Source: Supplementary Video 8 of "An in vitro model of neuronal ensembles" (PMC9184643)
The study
The authors grow dissociated hippocampal cells from late-stage mouse embryos (E17-18) on PDMS molds, where they assemble into networks of spheroid units called MoNNets (Modular Neuronal Networks). They image neuronal activity in them and use them to model mutations that raise schizophrenia risk.

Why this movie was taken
It gives representative recordings from three genotypes side by side, one sample each: left, wild type (WT); middle, Setd1a+/- (labelled Setd1), carrying one disrupted copy of a lysine-methyltransferase gene; right, Df(16)A+/- (labelled Df16), a model of the human 22q11.2 deletion. Neurons express the calcium sensor GCaMP6f from the synapsin promoter (greyscale, brighter when calcium rises, a proxy for neuronal activity). The round bodies are the spheroid units. Wide-field fluorescence, recorded at 30 frames per second at 37 °C; only a subset of the data is shown. The printed clock runs from 0.00 to 139.72 s. Scale bar 500 µm. The culture age of these samples is not stated, and no drug treatment is mentioned.

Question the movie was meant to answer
How do MoNNets of the three genotypes compare in overall morphology and in calcium activity within and between spheroids over time?

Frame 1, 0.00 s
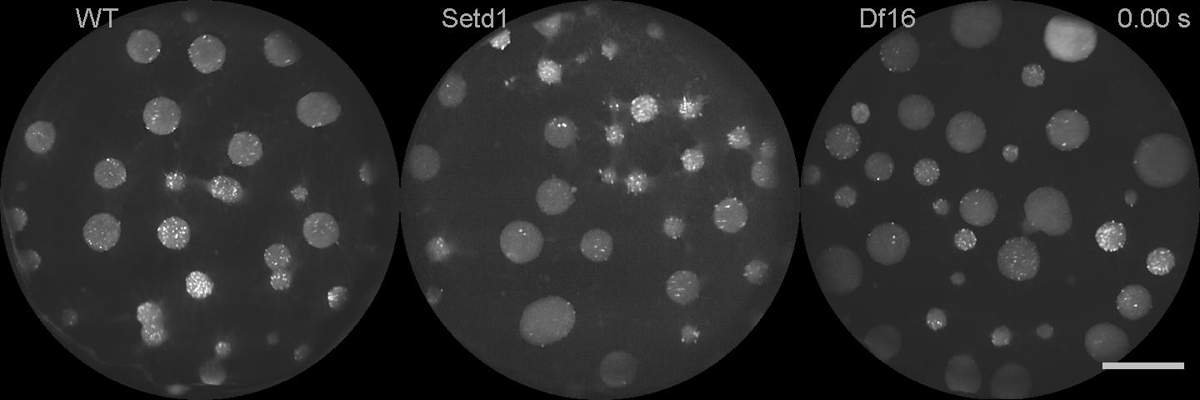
Each round body is a spheroid of hippocampal cells that clumped together after dissociation. Its neurons synapse densely with one another, and in MoNNets neurites also link neighbouring spheroids, making each unit a local circuit within a larger network. When a neuron fires, calcium enters through voltage-gated channels and, at active synapses, NMDA receptors, so GCaMP6f brightens and then fades over a fraction of a second or longer. Recurrent excitation can recruit a whole spheroid together, and the links can pass that activity on. The recording asks whether losing one Setd1a copy, or the Df(16)A segment, alters this coordination.

At the start, spheroids in all three cultures hold cell-sized bright points, probably single neurons, over a diffuse glow from out-of-focus cells. Some units, such as two small Df16 spheroids in the close-up, are packed with bright neurons while larger neighbours show only a few. One frame cannot separate firing from high resting calcium, stronger sensor expression or better focus. All three cultures mix large spheroids with small ones of about 80-110 µm, so none is uniform in size; the largest reach about 240 µm in WT and about 300 µm in both mutants. Faint strands join some WT units. The Setd1 sample has a cluster of small, ragged, bright units beside larger smooth ones, and Df16 includes a lobed unit that may be a fusion. With one sample each, these differences are only suggestive.

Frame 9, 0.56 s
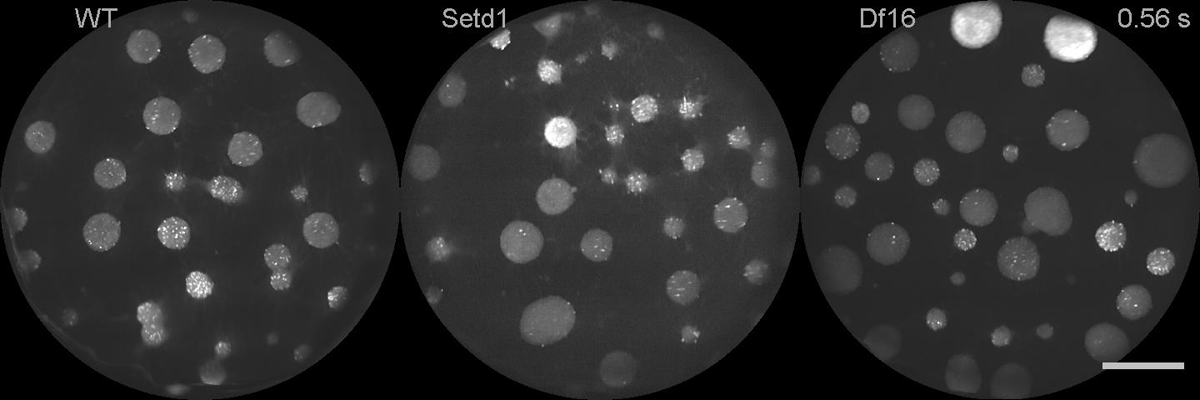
Whole spheroids are now firing as units. In Setd1, a spheroid with only a few bright cells at 0.28 s is lit throughout by 0.56 s, so most of its neurons were recruited within about 0.3 s. That speed fits recurrent synaptic excitation, with each spiking neuron pushing its neighbours past threshold. Fine streaks now fan out from its edge, probably neurites whose calcium rose as spikes travelled outward, although glare may add to the glow. The spheroid 400 µm below brightens by about a fifth, the large one beyond it by about a tenth, and the ragged unit nearest the burster slightly too, so its output probably reaches several neighbours but is too weak, so far, to make them burst.

In Df16, the large spheroid already bright at the start climbs steeply over the next 0.28 s, so its burst was caught at its onset. Its neighbour, about 600 µm away, goes from dim to fully lit in that same 0.28 s, as expected if one drove the other through connecting axons, though shared input or chance could look the same. The other Df16 spheroids and all WT units stay near baseline; half a second is too short to read this as a genotype difference.

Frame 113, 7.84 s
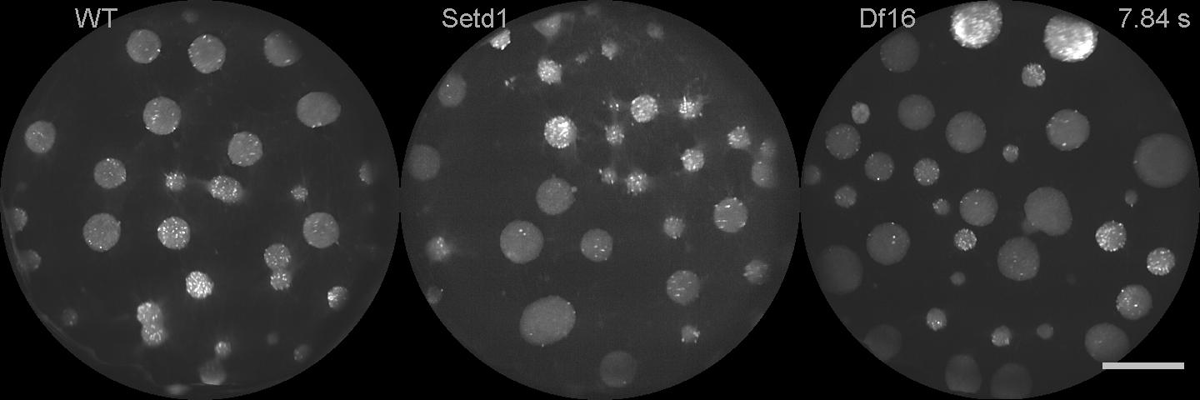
The Setd1 and Df16 bursters stay active through this stretch instead of simply clearing calcium. The Setd1 spheroid still holds about 95% of its peak rise at 1.68 s, when individual bright cells begin to show through the glow, and about half at 7.84 s. GCaMP6f itself resets within about a second after a brief discharge (PMC6593119), so its neurons probably keep firing at a falling rate, with slow calcium clearance as the alternative. Transmitter depletion and calcium-activated potassium currents probably wear the firing down. The spheroid just below behaves differently: its brightening fades in under a second while the burster stays bright. That rules out glare and marks a brief synaptic response that did not grow into a burst.

The two large Df16 spheroids sag over the first 3 s and then hold a nearly flat plateau, well above their neighbours. Their glow turns patchy, as if different neurons sustain different firing rates or sit at different depths. A flat plateau is hard to explain by clearance alone and favours continued firing. No other unit, including any in WT, shows a whole-spheroid burst, so activity has stayed local so far.

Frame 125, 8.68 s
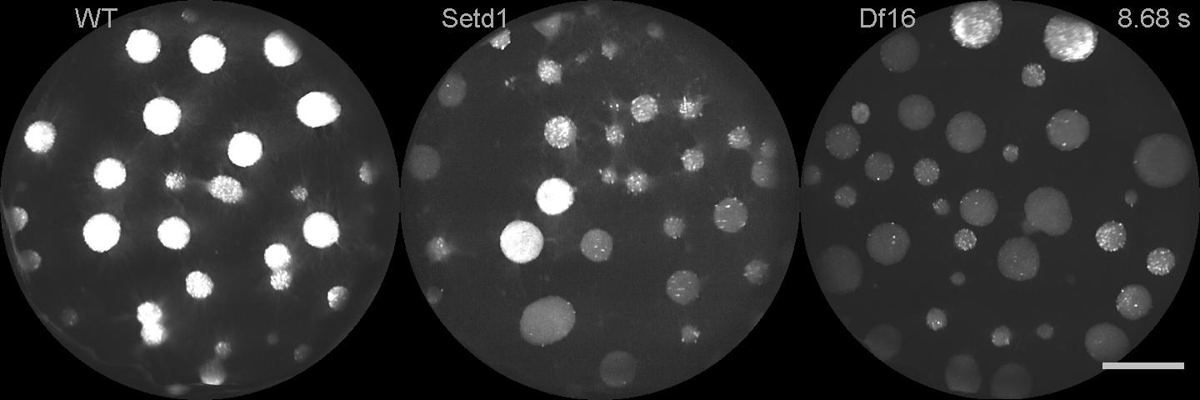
WT now fires a network-wide burst. At 7.84 s its spheroids were quiet, but by 8.12 s most of the larger ones are lit throughout, so excitation crossed roughly 2 mm in under 0.3 s. That is far too fast for a diffusing signal or a typical glial calcium wave, but easy for spikes relayed through axons and synapses linking the spheroids. Top, right, central and lower-left units are all bright at 8.12 s, while a left-edge unit, one below the centre and several small ones still fill in through 8.40-8.68 s, perhaps because they are recruited later or more weakly. The starting unit is not resolved, and clipped brightness hides peak sizes. The small units and the elongated one also respond, but more slowly and with a smaller rise, probably through fewer or weaker inputs.

In Setd1, two adjacent spheroids ignite together between 8.40 and 8.68 s, including the one just below the earlier burster. That earlier burster, still elevated, re-brightens modestly in the same interval, and two further units, including the large oval, gain a faint glow. The burst therefore probably sends synaptic drive to all of them, and the earlier burster answers only partly because it is tired. No new Df16 unit bursts; its two large spheroids remain elevated.

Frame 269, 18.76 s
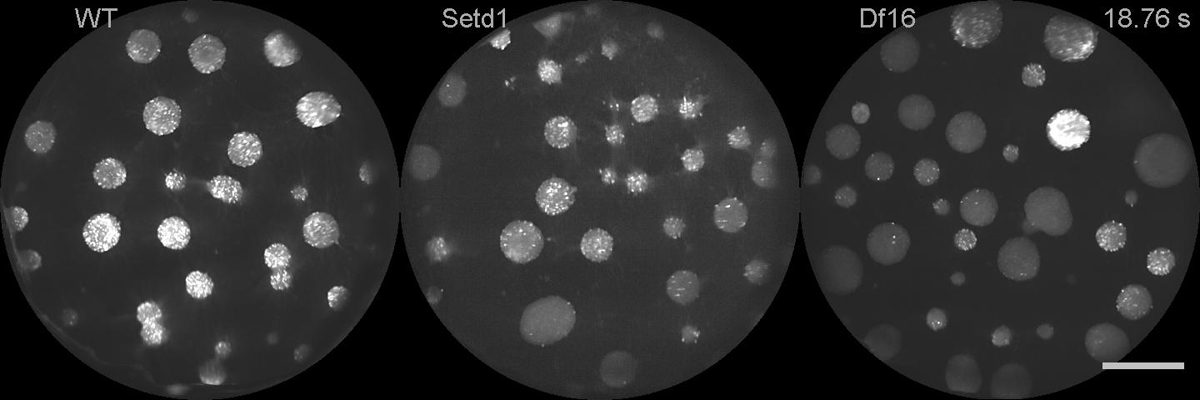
WT neurons follow their network burst with repeated smaller volleys as it runs down. The top units re-brighten at about 12.9 and 14.6 s, and the upper-right ones share the second volley and keep flickering to about 18.8 s, so linked spheroids re-fire together while the overall glow falls. Reverberation of this kind is known in cultured hippocampal networks, where a long refractory period follows it, attributed to transmitter depletion (PMC4446271). The left-edge unit is dim by about 14 s without re-firing, while two lower-left neighbours stay bright longest. Onsets differed by only fractions of a second, so burst strength, repeated firing or clearance probably sets this spread. The elongated unit peaks at about 9.5 s and loses half its rise, a real but weaker and slower burst.

In Setd1, a third spheroid beside the earlier pair ignites at 9.8 s. It had already brightened slightly with the pair at 8.68 s, so early input probably fell short and excitation built up over 1.1 s. From about 14 s these three and the movie's first burster flicker in lockstep, each small re-brightening shared by all four across 0.7 mm, which is strong evidence for coupling.

In Df16, one spheroid below the top pair bursts alone from 11.8 s and is still bright at 18.76 s. The top pair itself holds its plateau until about 16-17 s before dropping.

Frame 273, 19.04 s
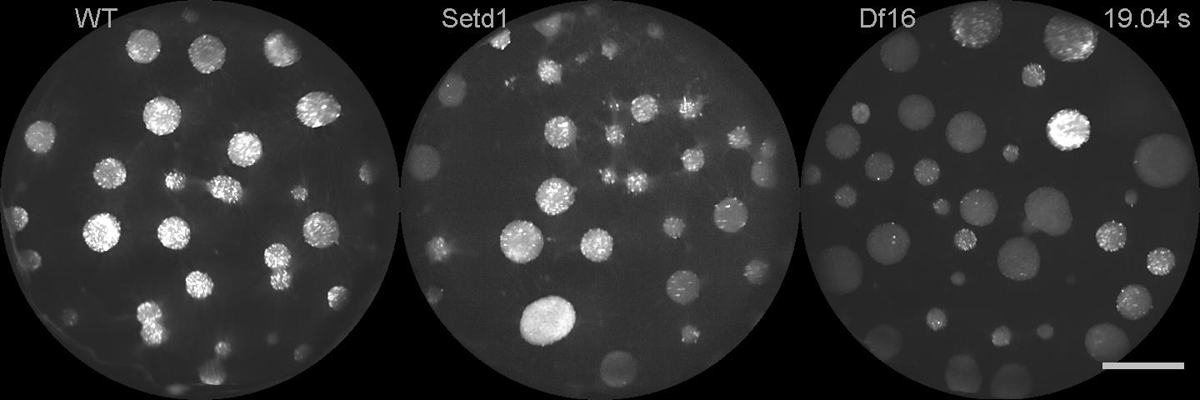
In Setd1, the large oval spheroid fires its first whole-unit burst of the recording, in step with another volley in its neighbours. At 18.76 s it was dim, with only a few bright cells near its rim. By 19.04 s it glows almost evenly across more than 300 µm, so much of its population was recruited within 0.28 s, as expected from strong recurrent excitation. Its earlier dimness therefore meant quiet neurons with low calcium, not a lack of live, GCaMP6f-expressing cells. Dim, smooth spheroids elsewhere, including many in Df16, could likewise be silent rather than empty.

The three nearest Setd1 spheroids and the movie's first burster re-brighten together in the same 0.28 s, so the oval unit has joined the group that was already re-firing in lockstep. Either could have triggered the other; the order is not resolved.

WT also re-fires. The central and lower-left spheroids, the left-edge unit and one top unit brighten together, while the other top units and the right-hand ones keep dimming. A subset of the WT network can therefore fire again about 11 s after the full burst, which hints that its links are stronger within some groups of spheroids than between them. The match in time with Setd1 is chance, since the cultures are separate. Df16 is essentially unchanged, its isolated burster still high.

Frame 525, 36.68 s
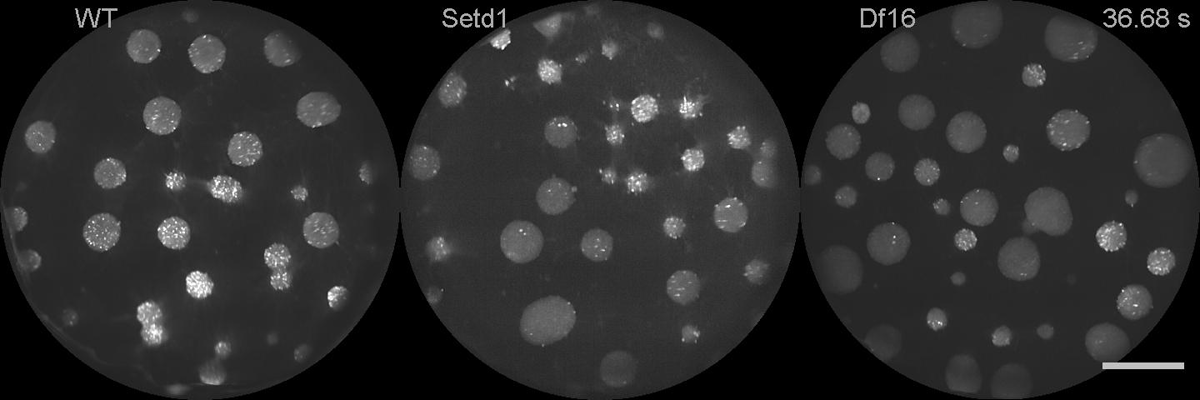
Setd1 neurons keep re-firing as a group before stopping together, and a second group starts as the first ends. The oval unit's neighbours flare jointly at about 19.3, 20.4, 21.6 and 22.7 s, joined by the movie's first burster, and then fall to near baseline within about 2 s; the oval follows by 25 s. So many shared volleys and a shared stop are hard to explain except by spheroids linked in one excitable circuit, probably halted by transmitter depletion and after-hyperpolarization, though common input remains possible.

Two adjacent Setd1 spheroids at the left edge ignite together by 22.40 s, 0.28 s before the first group's last volley, so the two groups may also be linked. The pair stays elevated and flickers in unison from about 31 s, with a last joint flare at 35.0 s before both drop by 36.68 s. Their plateau was therefore sustained, repeated firing that stopped, not slow clearance.

In WT, the re-fired central and lower-left units peak by about 20 s and then settle, leaving scattered bright neurons and no second network burst.

In Df16, the lone burster holds until about 22 s, becomes patchy, and nears baseline by 36.68 s without igniting a large neighbour. A small unit near it brightened with it only briefly.

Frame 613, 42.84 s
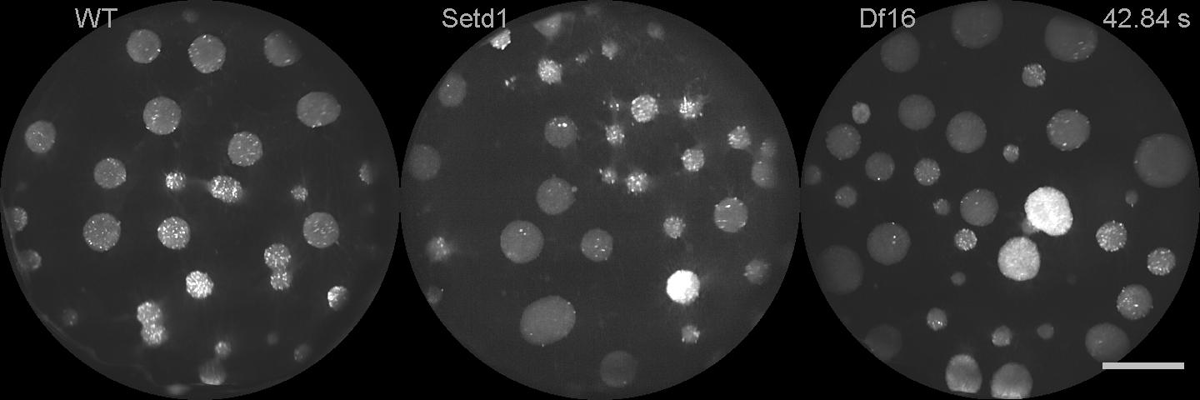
Df16 now recruits several spheroids in one episode, its broadest activation so far. The large lobed unit, its round neighbour and two units at the bottom edge all leave baseline between 42.00 and 42.28 s, although the farthest of them are about 1.1 mm apart, and all are lit by 42.84 s. This bears out the earlier suspicion that dim Df16 spheroids were silent, not empty. Onset shared to within 0.28 s by four units fits axonal coupling, as fast and nearly as far-reaching as in the WT burst; shared input remains possible, and the starter is hidden within that step. Small units near or between the two pairs brighten only slightly or not at all, so recruitment is selective, perhaps because connections are uneven or some units receive too little drive to cross threshold.

In the separate Setd1 culture, one spheroid at lower right bursts by 42.28 s. A small unit just below it brightens and fades within about a second while the burster stays bright, a weak synaptic response; no other large neighbour ignites. The two left-edge bursters dim further by about 39 s as their neurons clear remaining calcium. WT stays quiet between network bursts, with only scattered bright neurons.

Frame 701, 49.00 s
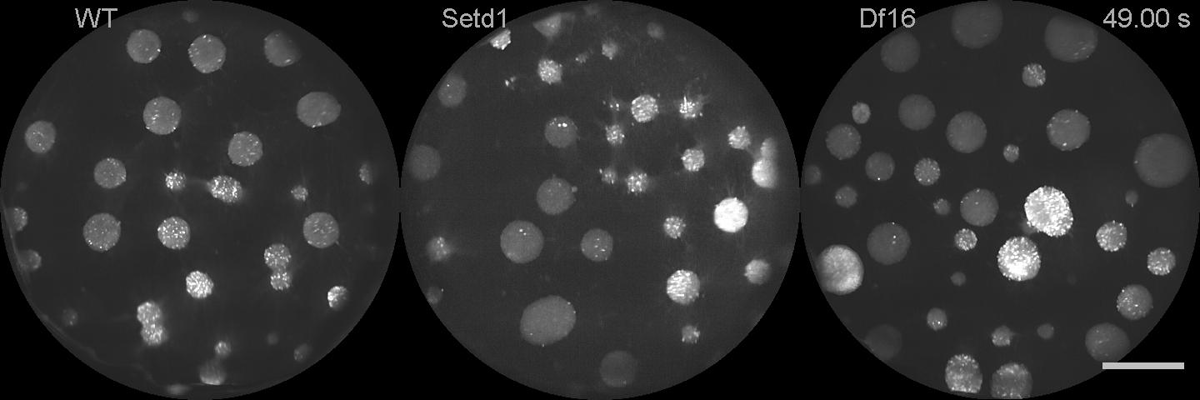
Setd1 neurons launch another local multi-spheroid event while their previous burst is still recovering. Between 48.72 and 49.00 s, a round spheroid goes from a few bright rim cells to lit throughout, two touching units at the right edge brighten strongly, and a smaller one below brightens by more than half. Their joint onset within 0.28 s fits synaptic drive through linking axons, with graded recruitment, though the starter is unresolved. The ragged units nearest this group also brighten modestly in the same step, so they receive some of its drive; those farther away do not. The earlier lone burster gives only a slight flicker. Its even glow had broken into separate bright cells by about 46 s, so it may still be refractory, or simply weakly connected.

In Df16, a very dim left-edge spheroid ignites alone between 48.16 and 48.44 s, another silent unit proving excitable. The near match in time with Setd1 is chance, since the cultures are separate. The four earlier Df16 bursters turn grainy; the central pair remains high over 6 s later, suggesting residual firing or slow calcium clearance. WT stays between network bursts.

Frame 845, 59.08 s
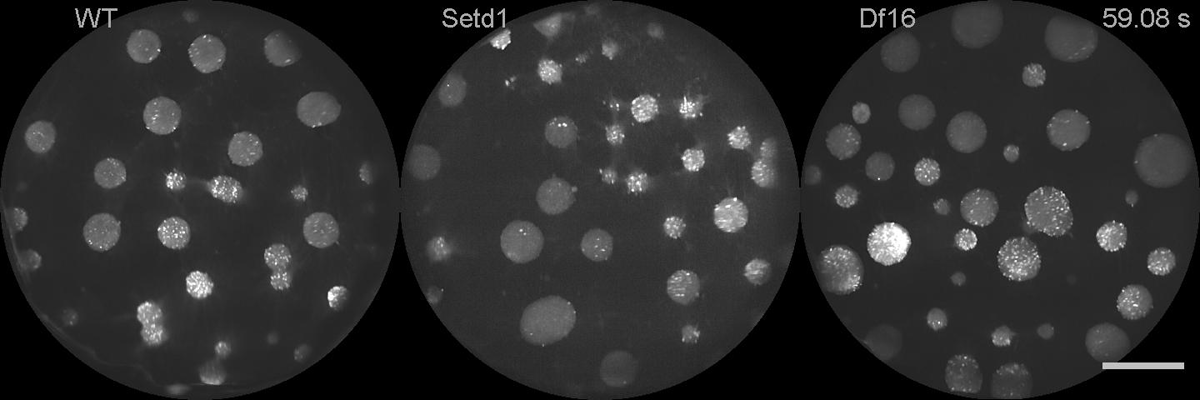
In Df16, a previously dim spheroid bursts as the central pair shuts down. A spheroid beside the lobed unit gains glow and speckled cells first, from 55.16 s. The new burster, about 600 µm away, then lights throughout from 56.28 s, together with a small unit on that side, and is still bright at 59.08 s. The 1.1 s lag is too long for simple axonal conduction, but a slow build-up of excitation could link them. The left-edge unit next to the burster fired about 8 s earlier, so its direct relay is unlikely.

The lobed unit stays high until 54.04 s and then drops by 55.72 s, while its partner falls mainly after 57.40 s. A plateau with a late drop favours sustained firing over slow clearance alone, and the staggered ends suggest each spheroid stops its own burst even when onset is shared.

In Setd1, the spheroids that fired at 49 s keep their glow and begin to flicker in unison at about 57.1 and 58.8 s, so their neurons are still re-firing as a group instead of only clearing calcium. WT remains quiet.

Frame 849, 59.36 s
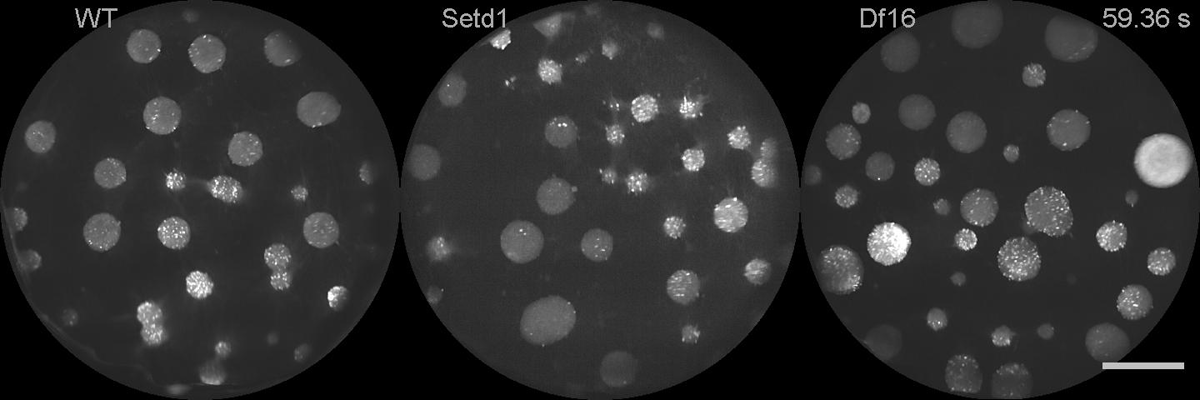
In Df16, the large spheroid at the right edge fires its first whole-unit burst seen in these frames. It held only a couple of bright rim cells at 59.08 s, yet by 59.36 s it glows throughout its roughly 350 µm width. Recruitment this fast needs spikes and synapses, so even this very dim Df16 unit holds a densely connected, excitable population, much like the Setd1 oval unit. The glow is smooth, with few distinct cells, probably because calcium rose together in somata and packed neurites, blurred further by out-of-focus light.

No neighbour brightens with it, including the small unit just below and the speckled ones nearby, so its output is weak, not yet effective, or meets cells still recovering. The left-side burster began about 2 s or more earlier and over 1.5 mm away, too long a lag for direct axonal relay, so this burst probably began locally. WT and Setd1 are essentially unchanged.

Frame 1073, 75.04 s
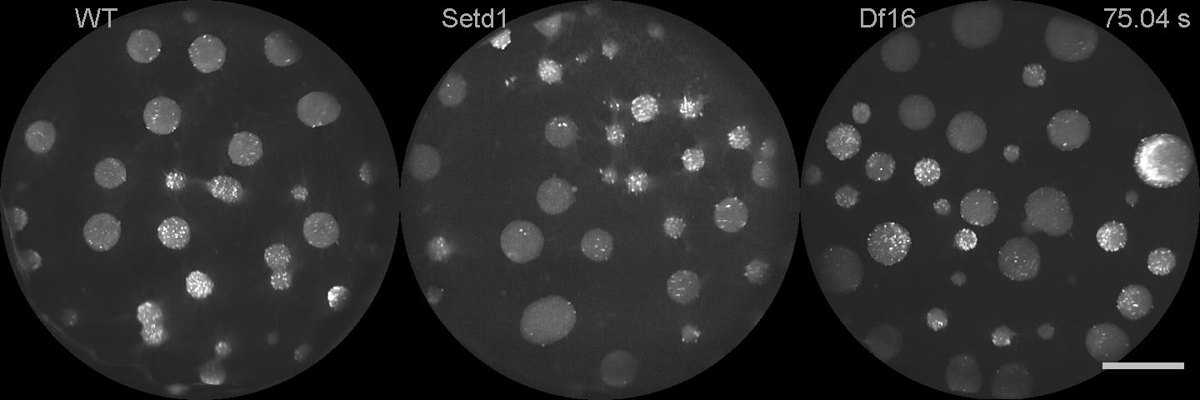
Two Df16 spheroids hold long bursts, and only one has largely ended. The left-side burster stays high through 69.72 s, its last strong glow on one flank, then breaks into separate bright cells between 72.52 and 75.04 s. That is well over 12 s after onset, so its neurons probably kept firing before slow fatigue stopped them. The right-edge spheroid loses its smooth glow by 61.88 s, leaving a bright crescent of cells along its rim, still high at 75.04 s. Its neurons thus differ in firing or calcium clearance, though uneven focus may contribute.

The left-edge unit and the two at the bottom edge, about 1 mm away, re-brighten together at about 60.8-61.6 s before settling. They began their bursts 6 s apart, so a shared rebound suggests that they are linked but were not always ready to fire together.

At upper left, two adjacent Df16 units gain active cells gradually, one from about 67 s and its smaller neighbour mainly by 75.04 s. This slow, partial recruitment lacks a burst's abrupt onset; weak drive or scattered spontaneous firing would fit.

The Setd1 group that fired at 49 s re-fires in lockstep, with joint flares at about 61, 63 and 64.4 s, and then all its members fall to near baseline within a few seconds. WT stays quiet, now over a minute after its network burst.

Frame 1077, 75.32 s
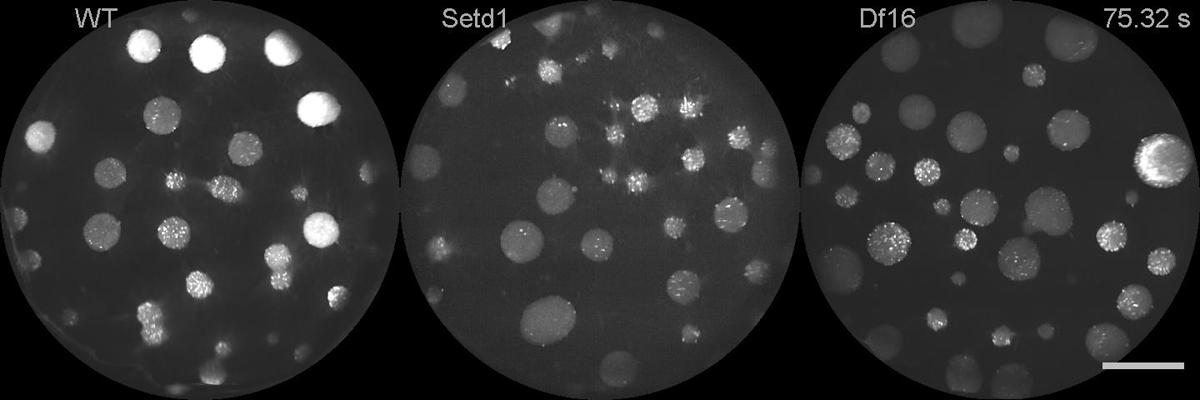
WT neurons begin a second network burst, about 67 s after the first. Five large spheroids along the top and right, plus one at the left edge nearly 2 mm from the farthest of them, go from dim to lit throughout within 0.28 s, which again fits axonal and synaptic relay. The first spheroid is again unresolved.

The central and lower-left WT spheroids, lying between lit units, stay at baseline. Recruitment therefore does not spread evenly outward by distance, as a diffusing signal would; it probably follows specific long axons. Most of these silent units re-fired together at 19 s while the right-hand ones did not, so the WT network probably holds at least two strongly linked groups that can fire jointly or apart. The silent group may also still be recovering from that extra firing. One unit at lower right brightens modestly, as if just starting or weakly driven. The long quiet spell suggests that the bursting neurons recovered from the earlier event, probably by refilling vesicles and losing after-hyperpolarizing currents.

Setd1 and Df16 are essentially unchanged, with the right-edge Df16 crescent still high.

